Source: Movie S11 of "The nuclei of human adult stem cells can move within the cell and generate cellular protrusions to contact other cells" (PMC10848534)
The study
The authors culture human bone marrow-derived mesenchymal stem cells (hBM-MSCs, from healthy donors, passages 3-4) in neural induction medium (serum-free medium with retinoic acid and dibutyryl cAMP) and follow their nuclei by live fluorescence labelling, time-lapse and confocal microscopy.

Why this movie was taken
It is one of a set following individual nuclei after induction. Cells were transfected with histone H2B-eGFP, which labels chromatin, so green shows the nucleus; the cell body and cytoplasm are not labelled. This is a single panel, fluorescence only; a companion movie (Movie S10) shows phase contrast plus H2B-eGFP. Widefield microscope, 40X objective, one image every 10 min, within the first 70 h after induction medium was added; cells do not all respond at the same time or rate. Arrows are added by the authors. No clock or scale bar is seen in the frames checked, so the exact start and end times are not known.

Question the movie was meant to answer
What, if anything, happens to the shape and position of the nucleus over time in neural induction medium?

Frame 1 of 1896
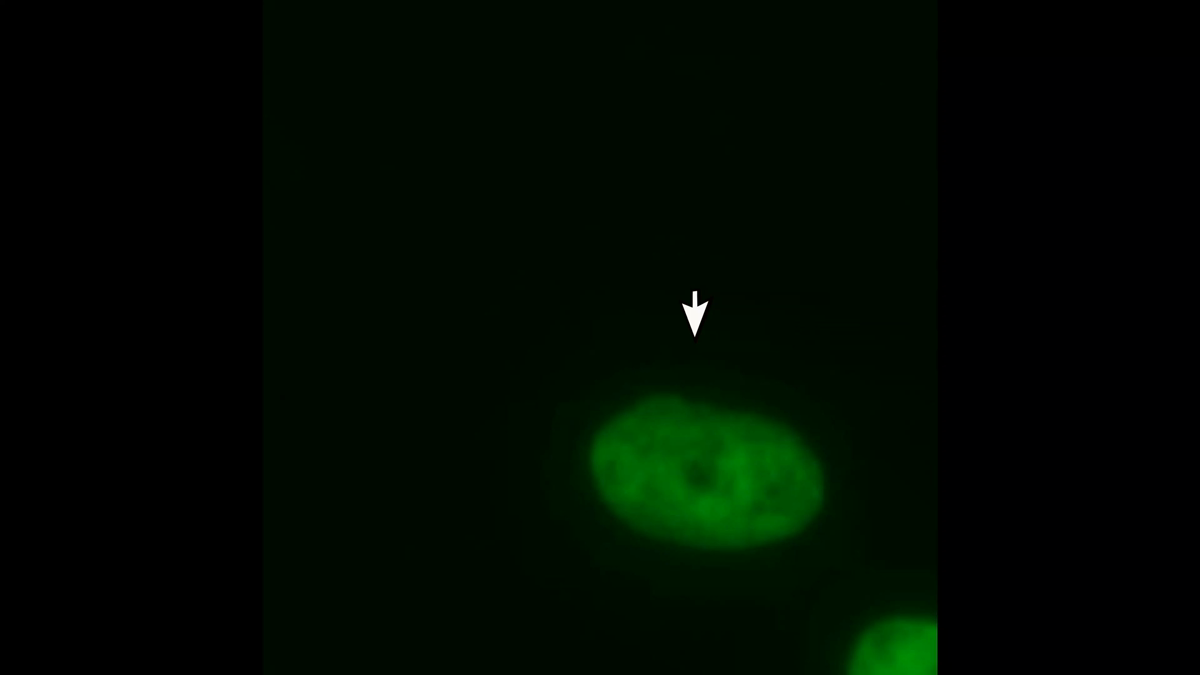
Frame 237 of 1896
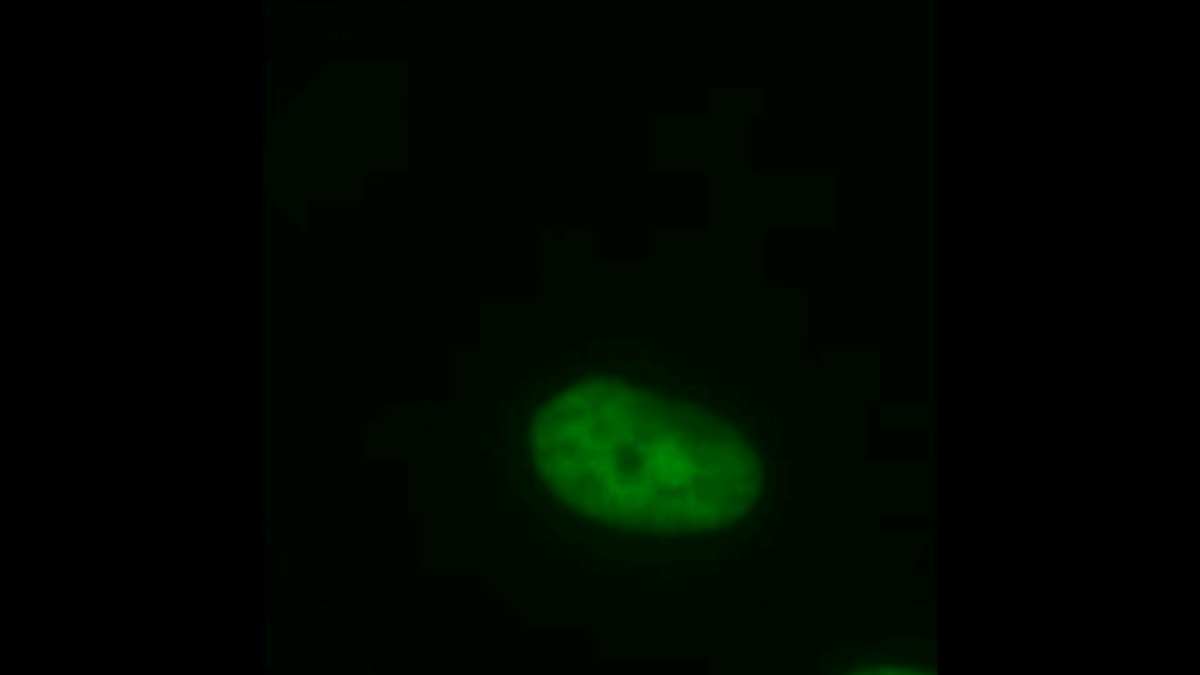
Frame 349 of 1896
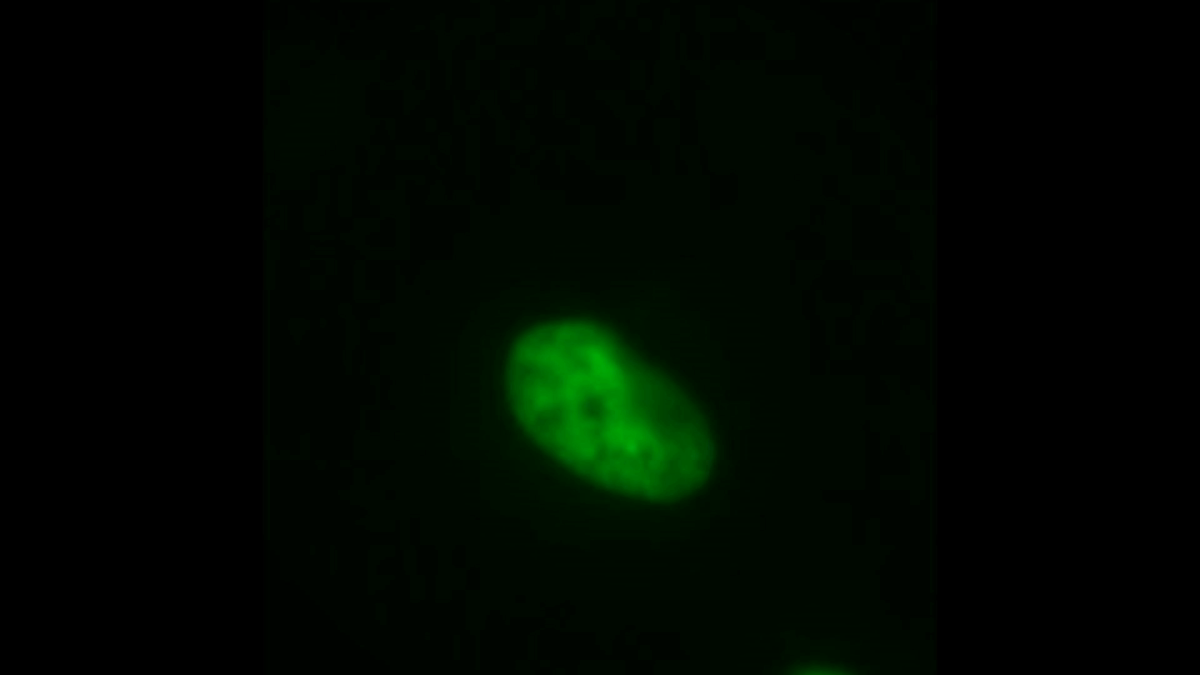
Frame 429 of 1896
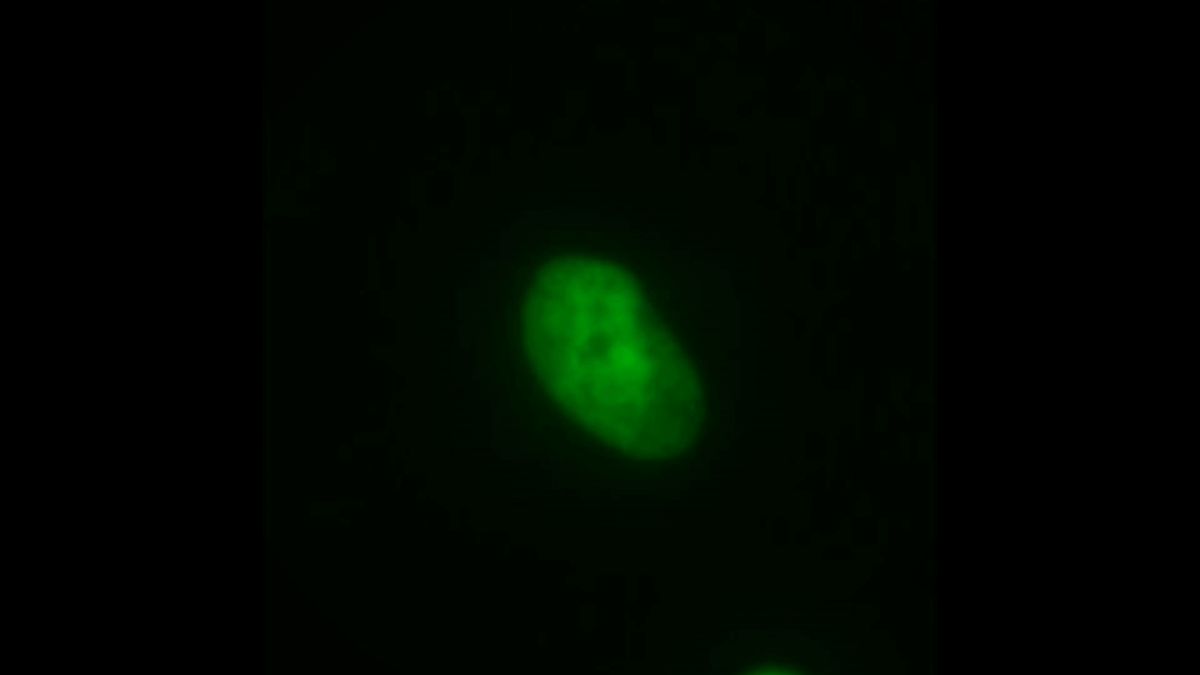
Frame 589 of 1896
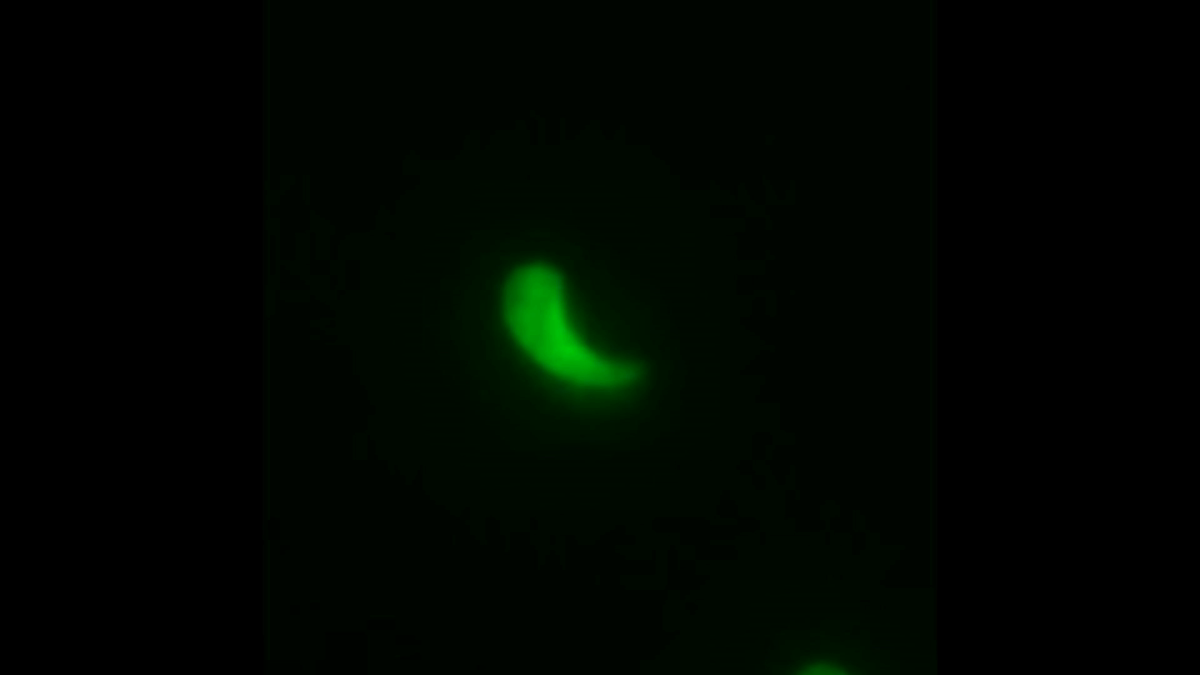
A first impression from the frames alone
Nuclear motility changes regime: slow one-way turning as a flat oval, then fast reversing swings once lobed. Seen: from 1 to 429 the oval turns slowly and mainly in one sense over many hours. From 1321 onward the line between the lobes turns by tens of degrees in single 10-min steps and reverses repeatedly (1353, 1365, 1433, 1457, 1465). Known: an uninduced control nucleus also rotates but stays oval. Inference: the novelty is the speed and reversal, not rotation itself. Loss of the actin cap that pins a flat nucleus may expose it to opposing microtubule motors. A protruding lobe could also act as a lever arm, or simply make rotation easier to see.

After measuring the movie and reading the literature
Nuclei turn faster after the cell rounds up
In all three treated stem cells measured, the nucleus turned faster after the cell rounded up; the one with a tail swung back and forth, but a nucleus that never grew a tail sped up too, so a tail is not needed.

The proposed cause, actin cap loss or opposing motors, cannot be tested here because only chromatin is labelled. The proposed role of the lobe was tested and failed in two of two other cells. What stands is the movement itself.

In this one nucleus I used 252 distinct images. Registration recovered injected turns of 2 to 40 degrees equally well in the flat, crescent and tailed stages. The flat nucleus turned about 41 degrees in one sense by frame 413. Once tailed, 27 of 88 image steps were at least 20 degrees, against 0 of 66 early on, and the axis swung about 130 degrees and back between frames 1345 and 1465.

Fig. S4B shows this cell's tail moving in depth within ten minutes, so the swing could have been tail bending. It is mostly not: texture inside the head lobe alone turned with the axis, with the same sign in 54 of 55 large steps. Nor does the cell body spin. In the companion movie fibres and blebs stay put while the head moves round the edge, and Fig. S3 shows this for three other cells.

The two-state account is too simple. The nucleus in the rounded cell stayed quiet for hours (1.8 degrees per step), then moved at 5.5 with no preferred sense before the tail was complete, then at 10 to 24. Translation rose too.

In Movie S8 a nucleus without a tail sped up from 3.7 to 12.0 degrees per step and went mainly one way. In Movie S14 turning rose modestly as the nucleus folded, and fell after lobing. A control nucleus had 0 of 98 steps of 20 degrees or more after frame 150. So faster turning after rounding holds in 3 of 3 induced nuclei; fast reversing swings tied to lobing hold in 1 of 3. The hours of delay in two cells show that rounding does not set the timing.

The source paper says the tailed nucleus 'began to move' and prints these swings with times in Fig. 5. The 2022 paper already says that kidney-shaped nuclei then move rapidly around the cell. Angular rates and the head-texture check are added measurement, not a new phenomenon. One weak lead remains, that a tail confines the nucleus to swings while a tail-less one circles: one cell of each, and in this cell the one-way sense was lost before the tail was complete. Many nuclei at one-minute intervals with membrane and microtubule labels would decide it.

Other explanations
1. Whole cell body rotates. Against: fixed fibres and blebs in 1 of 1 cell here and 3 of 3 cells in Fig. S3. 0.05.
2. The lobe is a lever arm driving the fast regime. For: S11 steps go from 5.5 to 13-24 deg as the tail forms (1 cell). Against: tail-less S8 speeds up; S14 has mean 10.1 at 1201-1400, 3.3 at 2001-2200. 0.1 as a general cause.
3. Only the tail bends or tilts in z. For: Fig. S4B shows this cell's tail changing z-plane within 10 min. Against: head texture turns too, same sign in 54 of 55 large steps. Some steps do mix in tail motion or defocus (for example 1209; 8 of 88 pairs matched poorly). 0.07.
4. A lobe only makes rotation easier to see. Against: injections recovered equally in the flat oval. 0.03.
5. Editing or dropped images. Against: one longer gap only; Fig. 5 shows flips with a clock at +29:50 to +32:00. 0.03.
6. Opposing microtubule motors: untested.

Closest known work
Nearest, opened: PMC10848534 (source): same cell, same onset of movement, swings printed in Fig. 5; no angular measurement. PMC9712539 (same group, 2022, passages opened): a nucleus becomes finger-like, then peripheral and kidney-shaped, and 'subsequently, the cell nucleus began to move rapidly around the cell'; lobed nuclei also move. Same: fast movement after remodelling, with no lobe needed. Differs: no angular speed in the passages read. What is left as new: angular rates, the stepwise timing and the head-texture check, in 3 cells and 1 control. Abstract only, not opened: PMC3344930, PMC5974301 (actin cap). Searches for nuclear rotation and cell spreading returned nothing usable; that nuclei rotate more in less-spread cells is a memory lead, not checked.

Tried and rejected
Two runs gave no output and were rerun more lightly (19 as 25/26; 41 as 44). Control S1: the first run tracked a yellow arrow and the second segmented nearly the whole field; both discarded, replaced by a check, where nucleus crops look right. In a check frames 45-150 average 6.7 deg (largest 18, 0 of 17 >=20) while the label is still brightening and segmentation is changing, so those are not used; the 3-deg grid makes 1.7-2.8 deg a ceiling for the rest. Correlations slightly above 1 in checks come from a scaling approximation. S8 frames 1330-1390 contain very large steps with shape change that may be wrong; the late S8 figures start at 1500. Summed small steps under-count flat turning in S11 (about -22 versus -41 deg), so the direct baseline is used. S8 and S14 keep some duplicate images or split steps (419 and 421 images). No micrometre calibration.

